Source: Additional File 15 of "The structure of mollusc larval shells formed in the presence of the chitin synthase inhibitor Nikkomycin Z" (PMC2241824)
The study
The authors rear larvae of the marine mussel Mytilus galloprovincialis in seawater with Nikkomycin Z, a competitive inhibitor of chitin synthase, and examine the larvae and their shells by video, polarized light and scanning electron microscopy to test what chitin synthesis does in shell formation.

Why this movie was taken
It is one of a set documenting the behaviour and appearance of living larvae at different ages and treatment times; other files show untreated larvae. Here the larvae are 15 days old (fertilization is day 0) and were treated from day 8 on. The test cultures used 5 or 10 µM drug; the caption does not say which was filmed. Live larvae were filmed in the culture dish with a 32× objective and a colour video camera. There is no fluorescent marker, and colours are not labels. The larval shell has two valves joined at a hinge; the velum is a ciliated organ. Single panel, no printed clock or scale bar; frame interval not stated.

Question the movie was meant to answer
What do the shells and behaviour of living larvae look like after a week of treatment begun at day 8?

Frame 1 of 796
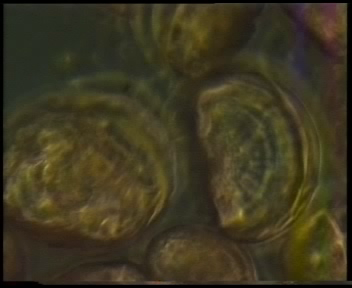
These are mussel veligers, larvae whose two shell valves meet at a hinge and enclose the soft body. In a healthy veliger, the ciliated velum extends from the gape to swim and gather algae, and retractor and adductor muscles pull it in and shut the valves. The mantle epithelium enlarges the shell at its free margin, secreting an organic matrix that guides calcium carbonate deposition. Chitin is part of that matrix, made by a membrane-bound synthase from UDP-N-acetylglucosamine, the substrate Nikkomycin Z competes with. Because treatment began at day 8, the first D-shaped shell was already built. The drug should therefore mainly affect later growth, including the umbo, the rounded bulge that untreated larvae of this study have raised above the hinge by day 12.

Several larvae lie crowded together, and none visible here has a clearly extended velum. The one seen side-on still has the D shape at day 15, with a somewhat uneven hinge line, no umbo, and a margin bordered by several nested contours, which could be growth lines or the edges of two slightly offset valves. Keeping that outline is probably a sign of arrested growth rather than of health, although one frame cannot show what caused it. The finely striped arc inside it is probably folded ciliated tissue, likely the withdrawn velum. Its neighbour is packed with refractile viscera.

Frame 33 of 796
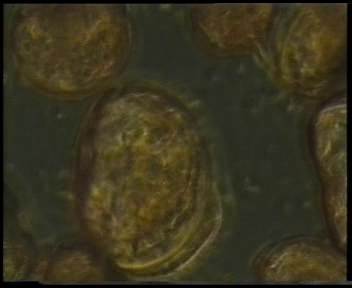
The larva packed with refractile viscera is turning as a unit. Its hinge side swings through very roughly a quarter turn, progressively rather than in one jerk, while the D-shaped neighbour and the nearest others keep their orientation. The larvae's shared displacement is probably the dish or stage being moved and says nothing about swimming, but a turn limited to one animal does not fit that. The likely motor is cilia at the gape: as the free margin comes into focus, a fringe of fine, hair-like projections stands out beyond it, first early in the turn and again just before its end. Individual beats are not resolved, and a local current or a push from a neighbour remains possible, but the velum probably still carries cilia and generates force after a week of drug while hardly protruding.

The larva also shows separated contours beyond the soft body at the same margin. Because the fringe springs from the outermost one, that contour is probably the rim of a slightly projecting velum. A second valve edge just inside it is also possible, so this need not be gaping or abnormal growth.

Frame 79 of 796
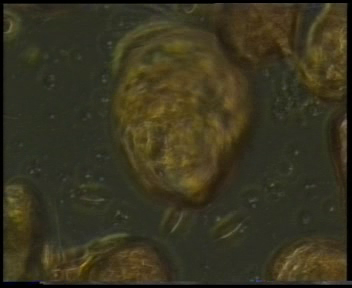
The larva that was turning has kept going and is now travelling as well, which points to sustained propulsion rather than a single nudge. Its hinge swings through more than half a turn in the same direction. Meanwhile its body follows a curved path among neighbours that mostly hold their positions, apart from one alongside, which shifts away and may have been pushed or be moving itself. Slender particles nearby, possibly algal cells, barely move relative to those neighbours. That weakens the local-current explanation, unless they are settled on the dish floor.

Cilia near the gape probably supply an off-centre thrust, so the larva circles instead of swimming straight, although no beat is resolved. Partway through, its free margin shows two distinct rims with granular material between them, the outer one covering only part of the margin. A growth line would follow the whole shell edge, so this is more likely a lobe of velum pushed a little way out of the gape, continuous with the fringed rim seen earlier; an offset second valve remains possible. The larva then tilts and leaves focus, so its later pointed outline is not evidence of a shell change.

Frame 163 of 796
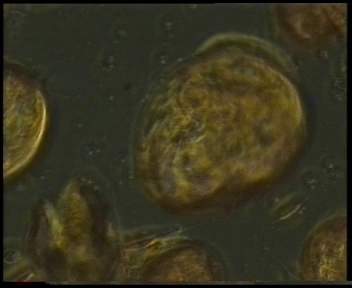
The circling larva completes about one full clockwise turn, again in the same rotational sense, and its small looping path brings it back near its start. It comes back to the same orientation roughly 80 frames after it last held it. Such regular motion in a closed loop fits continuous off-centre ciliary thrust, so some cilia probably still work after a week of drug. The larva passes over the slender particles and leaves them in place, so they probably lie on the dish floor; this weakens my earlier use of them against a current, although the repeated circling still favours self-propulsion.

A translucent crescent stays at the larva's free margin throughout the turn, so it belongs to the animal. It projects along only part of the margin and carries faint hair-like lines beyond its edge where focus allows. That suggests a partly protruded velum on one side of the gape, which would also explain thrust that is off-centre; an offset valve edge remains possible.

A neighbour seen nearly end-on now shows two separated valve edges with soft tissue between them. It may have gaped through adductor relaxation, or simply turned; neither shows that the drug caused it.

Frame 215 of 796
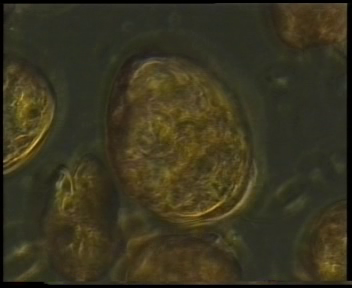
The circling larva turns clockwise by roughly another third of a turn, then almost stalls as it drifts up against the end-on neighbour and the larva beneath it. Contact or friction may be absorbing the presumed ciliary thrust, though the cilia could also have slowed or stopped; since no beating is resolved, the halt does not show drug-induced fatigue.

In sharper focus, the translucent crescent is a thin, smooth rim running beside the shell margin, with fine contours between the two and no fringe beyond it now. It could be velum lying more closely against the gape with its cilia still or folded, which would suit the stall, or the edge of the second valve with the velum withdrawn. Whether any valve offset reflects tilt, ordinary gaping or a hinge weakened by reduced chitin synthesis remains open.

The end-on neighbour's valve tips appear to draw closer together gradually. Its adductor may be pulling the valves shut, which would mean the muscle and its shell attachments still carry force, but a slight tilt or the focus shift could also narrow the gap.

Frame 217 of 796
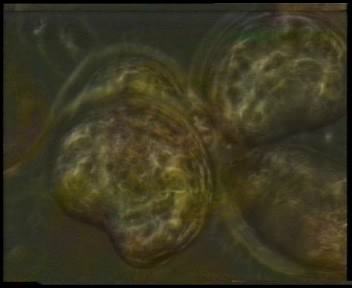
The recording cuts here to different larvae within a single frame, so this is not the circling animal changing shape, and whether its stall ended stays unknown.

The central larva has a deep notch between two rounded shoulders, most likely on its hinge side, where a straight-hinged veliger should be flat. Opposite the notch, a pale cap arches well beyond the shell margin with tissue beneath it, so it may be velum or mantle protruding through the gape, or a second valve sitting skewed. Concave hinges are a familiar abnormality in stressed mussel larvae. In acidified cultures of this species they arise when the shell field forms, before calcification, from an indented chitin-based matrix, and often occur together with protruding mantle or velum (PMC6304040). As the first shell here predates the drug, a similar early defect is one explanation; my guess for a drug effect is that poorer matrix let later growth or muscle pull distort the hinge, but tilt could look the same.

A neighbour's viscera sit back from several concentric margin contours, suggesting growth lines or retracted tissue. The larvae meet at granular material, perhaps mucus or protruding tissue. No movement can be judged yet.

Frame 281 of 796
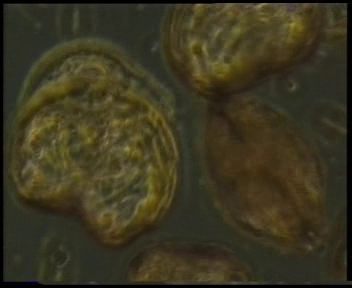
The notched larva keeps part of its soft body, probably velum, outside the gape. In sharper focus, the cap opposite the notch holds folded, cell-rich tissue, its edge looks finely fringed, and its outline dips on one side and later fills out. A flexible lobe fits that better than a rigid second valve, though a valve edge may still lie over it. The larva barely moves while the cap is out, so any cilia are not driving it strongly. Just outside the cap, brightness changes from frame to frame about two to three times as much as in open water, whereas beside bare shell edge it does not. That hints at weak ciliary motion, but no beat is resolved and jitter of a bright edge may contribute.

The notch persists in focus, so it is a real feature of the shell outline rather than blur, and the neighbour's presumed hinge side also looks slightly indented. Two such outlines hint at a shared hinge defect, but tilt remains possible and neither establishes a drug cause.

That neighbour rolls gradually, changing its concentric contours, and a gap opens between it and the notched larva. Cilia or drift could do this. The late jump of the whole field is probably the dish being moved.

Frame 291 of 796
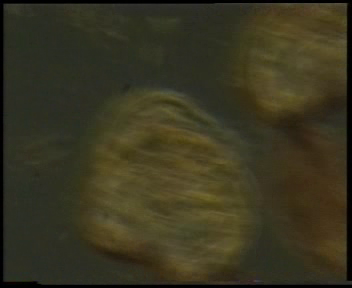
The larvae show no behaviour of their own that can be separated from the movement of the dish. The notched larva, its neighbours and the loose particles first shift together in small steps, and then the larvae sweep sideways by a similar amount while keeping their spacing. The streaking across the viscera at the end is motion blur, not ciliary beating or contraction of the gut.

The notched larva keeps its cap of soft tissue outside the shell margin through the early shifts, and the cap still seems to be there in the blur. In other bivalve veligers, a disturbance often makes the retractors pull in the velum and the adductors shut the valves. No such withdrawal is visible here, which could mean a sluggish or mechanically hindered response, but the jolt may be too gentle or too brief to provoke one, and the cap may be partly valve edge. The hinge-side notch travels unchanged with the shell until blur softens it, consistent with a fixed feature of the outline.

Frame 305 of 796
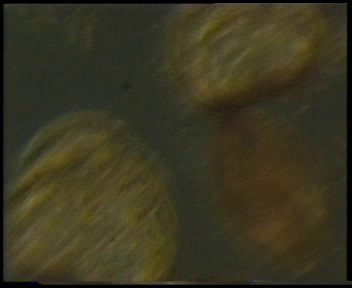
The larvae remain passive: the dish movement pauses briefly, then sweeps the notched larva, its neighbours and the slender particles along together, with their spacing nearly unchanged. No swimming or turning of their own can be separated from that carriage.

In the pause, the notched larva shows folded tissue beneath a smooth outer rim with a faint fuzzy border. That mix fits a partly extruded velum under or beside an offset valve edge, and the fuzz could be cilia or only an optical halo. The cap survives this second disturbance, so the larva again shows no obvious retraction or closure. Its retractors and adductors may be unresponsive or blocked, or the movement may be too weak a stimulus.

Beside the notch, a clearer patch inside the shell holds coarse parallel stripes that are present before the blur begins. They could be muscle fibres or folded ciliated tissue, but no contraction or beating is resolved to decide between them.

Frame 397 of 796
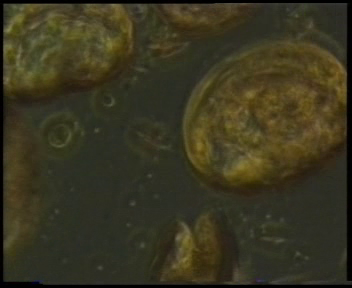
The notched larva is carried out of view as the field moves, but just before it goes, its cap comes into focus with an unmistakable row of short hairs along the margin. These are probably velar cilia, so the cap is velum, or at least includes it, left outside the shell rather than only a skewed second valve. The motion of the cilia cannot be judged in this brief view.

An edge-on larva, touching the hinge side of a D-shaped one, slowly pivots about that contact. The dark seam along its body swings in one direction by roughly 25 degrees, about half of it while the dish is still; the D-shaped larva and nearby particles hold their positions then, which argues against carriage or a broad current. Cilia probably push while the contact, perhaps mucus, acts as a tether, though a small imbalance could also tip it. The seam stays narrow, consistent with nearly closed valves, unless it is the hinge.

The D-shaped larva's hinge side is only shallowly indented, and the larva brought in beside it has a smooth, rounded shell with continuous concentric rims, so deformity is not uniform. An end-on larva, however, shows a V-shaped cleft between its valves, perhaps a gape or the view across the hinge.

The slender particles have long needle tips, so they are probably diatoms. They lie undisturbed near the larvae, with no visible feeding current.

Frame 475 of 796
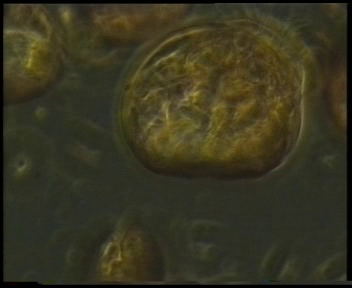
The rounded larva turns itself while pushing ciliated velum a little way through its gape. Its hinge swings clockwise by roughly 25 degrees, slowing as it levels out, while the nearby diatoms keep their orientation, so carriage by the dish does not explain the turn. Beyond the free margin, opposite the hinge, soft tissue bulges past the shell edge with a fringe of fine hairs that rearranges from frame to frame, while the water beside the hinge stays quiet. That is what beating velar cilia should do, although the beat itself is too fast to resolve here and refocusing adds some of the change. The fringe covers only part of the margin, so an uneven, partial protrusion could supply the turning force after a week of drug.

The larva also seems to roll: a second rim emerges at the margin, probably the other valve's edge, and the visible viscera change, partly through refocusing. Its hinge line now looks nearly straight. This larva thus escaped the inward bending, but it has no umbo at day 15, whereas untreated larvae of this study are already umbonate at day 12, so its shell also seems held at the D stage. The end-on larva's cleft narrows, perhaps by adductor closure, but tilt or refocusing could do the same.

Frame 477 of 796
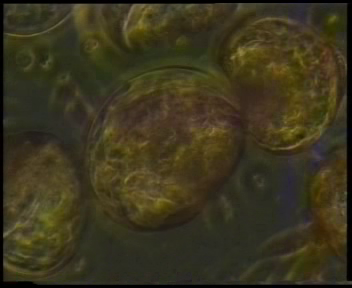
The film cuts here to another group of larvae within a single frame, so this is not the rounded larva changing shape. Whether it fully extended its velum or kept turning stays unknown.

The central larva probably holds its soft body withdrawn inside the shell. Its viscera stop short of a smooth, pale crescent along the free margin, with several fine contours continuing down one side. A rim this thin and even fits shell, either recently added margin or the second valve's edge, better than the fringed tissue in the last scene, and no cilia are visible beyond it. If it is new margin, the mantle kept depositing shell despite the drug, but growth from before day 8 or a tilted valve would look similar.

Its neighbour, touching it, also has a continuous rounded rim around dense viscera, so gross deformity is again not universal. Streaked tissue in the larva on the other side could be muscle or folded velum. No behaviour can be judged yet.

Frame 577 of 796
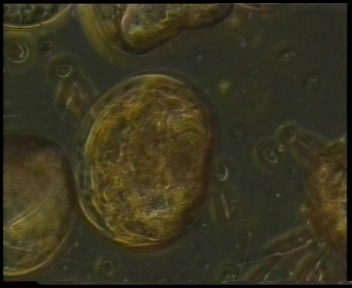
The larva that touched the central one turns edge-on, rises out of focus and leaves within a few dozen frames, the clearest case of directed travel so far. As it turns away, a small translucent cap with faint hairs shows beyond its free margin and then trails behind as it goes, so part of the velum is probably out and its cilia are the probable motor even after a week of drug. The central larva, the others and the diatoms largely hold their places, so the dish is not carrying it. A few round, loose cells drift through the water it leaves, which could reflect its wake or their own swimming; a local current remains a weaker alternative.

The central larva meanwhile turns counter-clockwise by roughly 30 degrees, almost all of it while its neighbour slides along it, and it stops turning as contact ends. That timing and direction fit frictional drag, perhaps through mucus, better than its own swimming, though a brief ciliary push is possible. Its pale rim and fine contours turn with it, so they belong to the shell margin, and no soft tissue clearly protrudes. Opposite them, the presumed hinge side is nearly straight with a slight indentation, which may be mild distortion or simply tilt.

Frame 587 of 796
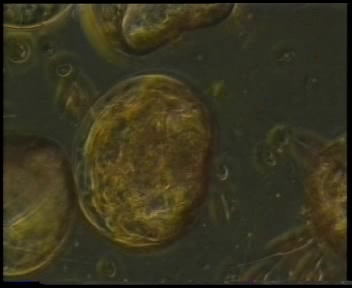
The central larva is now essentially at rest. Its hinge side, pale rim and packed viscera keep their positions, and no velum emerges at the gape. With the departed neighbour no longer sliding along it, it makes no further turn, which supports frictional drag over self-propulsion as the cause of its earlier rotation. It still touches another larva, though, so contact could be holding it against weak ciliary thrust, and this short stillness does not show drug-induced immobility.

The only slight activity is around the partly visible larva across the gap. A round, cell-like particle among the material at its edge creeps toward the central larva, while nearby diatoms and a fixed speck stay put. That material may be held in mucus and tugged by a small movement of the larva. A blurred particle near the central larva also sways back and forth. Ciliary flow could stir both, or the swaying one could be a motile alga, but no beating is resolved.

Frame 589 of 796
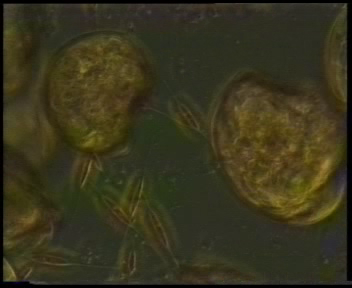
The film cuts here to another field within a single frame, so the central larva's stillness has no known outcome, and no movement can be judged yet.

Two larvae now show a concave side where a straight-hinged veliger should be flat: a small, sharp indentation in one and a broad notch between rounded shoulders in the other. With the notched larva seen earlier, this makes an inward-bent hinge look like a recurring outline rather than a single accident of tilt, unless one of these is that same animal filmed again. My guess is that chitin-poor matrix added after day 8 left the hinge region less able to resist muscle pull or uneven marginal growth. Early defects would look similar: in acidified cultures of this species, concave hinges trace back to the shell field before calcification (PMC6304040).

In the broadly notched larva, a smooth rim stands away from the viscera opposite the notch, with a clear space beneath. It could be an offset valve edge or a partly projecting velum, and no fringe is visible to decide. Both larvae still hold dense viscera, and needle-tipped diatoms lie uneaten beside them.

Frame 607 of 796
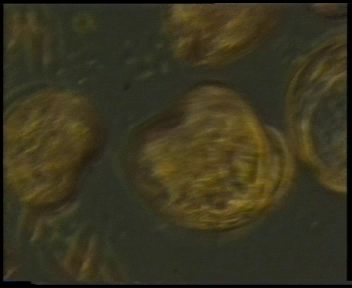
The broadly notched larva is turning and rolling on its own, probably by ciliary thrust. It swings counter-clockwise by roughly 40-60 degrees, starting while the dish is still, and the sharply indented larva and the diatoms keep their orientation. The later shared shift of the field, with its blur, is carriage by the dish. No beating is visible, and a push from the larva touching it remains possible.

The roll makes the notch look shallow, then deep again. It is therefore a real feature of the shell, but its apparent depth depends on viewing angle, so my comparison of notches between larvae needs more caution. The rim opposite travels with the larva and swells into a cap of nested, smooth crescents. In a sister film of day-12 larvae also treated from day 8, crescents of just this form carry a fringe of long cilia, so this cap is probably velum projecting from one part of the gape. Its own fringe is not visible here, and an offset second valve may contribute an edge. Curved strands briefly visible beneath the margin could be retractor muscle or folded velum.

The larva beside it shows a pale interior within thick contours, perhaps withdrawn tissue or a partly empty shell.

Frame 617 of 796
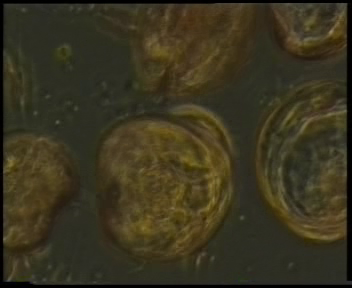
The broadly notched larva keeps turning and rolling the same way, which fits continuing ciliary thrust after a week of drug. Its notch and the cap opposite swing counter-clockwise together by roughly 40-60 degrees, partly while the dish is being moved. The rotation continues after the field settles, while its neighbours hold their orientation. A clear gap now separates it from the larva it touched, so a push from that neighbour becomes less likely, although no beating is resolved.

As the larva rolls, its notch fades from the outline into a dark indentation just inside the edge, probably because one valve now overlaps it. The cap shifts along the margin as a separate smooth arc. Velum leaning out of one side of the gape would do this, and a second valve seen obliquely would look similar. Beneath the margin, a clear pocket bordered by folded tissue suggests mantle cavity beside organs that remain inside.

The pale neighbour shows granular tissue inside its concentric rims, so my suggestion of a partly empty shell now looks less likely.

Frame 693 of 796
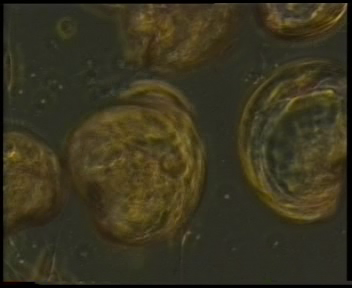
The broadly notched larva swims in a tight loop, completing slightly more than one counter-clockwise turn. Its notch passes through every orientation in order, coming round about every 70-80 frames, while its body travels around a small closed path and ends beside the sharply indented larva. The neighbours and diatoms keep their orientation, apart from small shared shifts of the dish. It brushes the pale larva on the way but turns before, during and after that contact, so a push is unlikely and continuous off-centre ciliary thrust is the best explanation. The first circling larva turned clockwise at a similar pace, but the opposite sense need not mean a different defect, because the apparent direction reverses when an animal lies on its other side.

The larva also wobbles: the notch deepens at mid-turn, then again lies inside the outline, while the cap opposite disappears and re-emerges. That repeat supports a fixed indentation and a projection that belongs to the animal. If the cap is velum pushed out on one side, as it probably is, it would provide just such a lopsided drive. An obstructed or incompletely retracted velum is one guess, but neither the shape nor the circling establishes a drug effect.

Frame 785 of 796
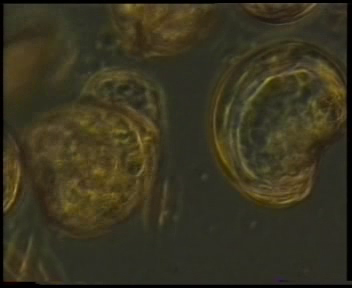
The broadly notched larva keeps swimming in circles, completing nearly another counter-clockwise turn. It loops away, brushes the pale neighbour and returns near its start. Its turn seems to slow at contact but continues afterwards, while the neighbour holds its orientation. This supports sustained off-centre ciliary thrust after a week of drug, although no beating is resolved.

At the loop's end, the projecting cap opposite the notch stands clear of the shell and contains lobed, cell-like tissue beneath a thin outer rim. Tissue lying wholly outside the main shell outline fits partly extended velum, perhaps with mantle; tissue showing through a transparent, offset second valve is the remaining alternative.

As the field shifts, the stationary pale larva reveals a deep hinge-side cleft and nested, smooth margins, so inward bending coexists with a continuous rim. It recurs here, but a drug cause needs untreated larvae of the same age for comparison.

A blurred larva enters above the focal plane, moving against the slight field shift and carrying its own pale arc beyond its margin, so it is probably swimming with some velum out.

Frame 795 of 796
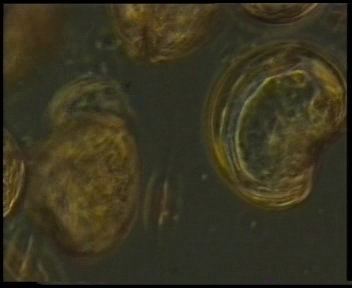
The circling larva is still under way as the film ends, turning a little further counter-clockwise while rolling and gliding off the diatom it had partly covered. The diatom and the pale larva stay put, so the dish is not carrying it, and off-centre ciliary thrust remains the likeliest motor, though no beating is resolved. As it rolls, its broad body narrows toward an edge view, which is a change of angle, not contraction.

The cap turns with the body and stays outside the shell to the end. Its lobed tissue is still visible under a curved, finely contoured band, so it still reads best as velum, perhaps with mantle or a second valve edge alongside. The larva makes no visible attempt to pull it in.

The blurred larva moves on toward the edge of view, supporting swimming. The pale larva keeps its cleft and nested margins with no visible contraction. Motility thus persists alongside misshapen shells, but this film alone cannot assign the deformity to chitin synthase inhibition.

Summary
Mussel veligers normally swim with a ciliated velum, close their valves by muscle, and enlarge the shell at the mantle margin, where chitin belongs to the organic matrix. Four groups of larvae appear here, separated by cuts at frames 217, 477 and 589. In the first, one larva with a fine fringe at its margin pivots and circles clockwise, about 80 frames per turn (1-163), then stalls against neighbours (215). In the second, a notched larva with a projecting cap stays passive as the dish moves (217-305); the cap proves to bear cilia (307-311), and a rounded, straight-hinged larva turns with an active ciliary fringe (475). In the third, one larva travels away trailing a small velum-like cap (by 577), probably dragging its neighbour round by friction; the neighbour then rests (587). In the fourth, a broadly notched larva loops counter-clockwise at a similar pace with a tissue-filled cap outside its shell (607-795), while a pale neighbour keeps a cleft hinge side. Off-centre ciliary thrust best explains the circling, although no single beat is resolved. Full velar extension, feeding and shell growth were not seen.

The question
The movie answers much of it. After a week of treatment, larvae keep two-valved shells, dense viscera and working cilia, and some move by themselves, often in circles (33-163, 607-795). Their shells look held back: none seen clearly side-on has the umbo that untreated larvae of the same study carry at day 12, and they are roughly the size of untreated 8-day larvae filmed with the same objective, so there was probably little net growth during treatment. Some keep a rounded D with a nearly straight hinge (475), whereas others are bent inward on the presumed hinge side (217, 589, 795). Projecting caps, at least one clearly ciliated, are probably velum left partly outside. The lack of an umbo and of growth fits the drug better than chance. Hinge bending and circling are less certain, because there is no untreated day-15 film, the dose is not stated and only a few larvae are seen.

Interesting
1. Hinge-side indentation coexists with smooth margins (589, 795). In acidified cultures of this species, concave hinges come from an indented chitin-based matrix before calcification (PMC6304040), which cannot be the route for a drug added at day 8 unless these larvae were already abnormal. Chitin-poor matrix might instead let the hinge yield later. The indentation is fairly certain, its cause very uncertain. Following individuals from day 7 with and without drug, with polarized light, SEM and chitin staining, would separate new bending from earlier defects.

2. Larvae circle with velum only partly out, on one part of the margin (1-163, 607-795). Lopsided protrusion could provide off-centre thrust, although crowding near the dish floor might suffice. Self-propulsion is likely, abnormality unproven. High-speed imaging of ciliary beat and tracking against controls in open water would test this.

3. The notched larva keeps its ciliated cap out, without visible closure, through dish movement (281-311). In acidified larvae, protruding mantle or velum often accompanies a bent hinge and may reflect inability to retract (PMC6304040). Here retractors, shell attachments or a shell too small for the body could be at fault, or the stimulus was too weak. My confidence is low. Calibrated taps, with muscle staining and attachment-site microscopy in treated and control larvae, would distinguish these.

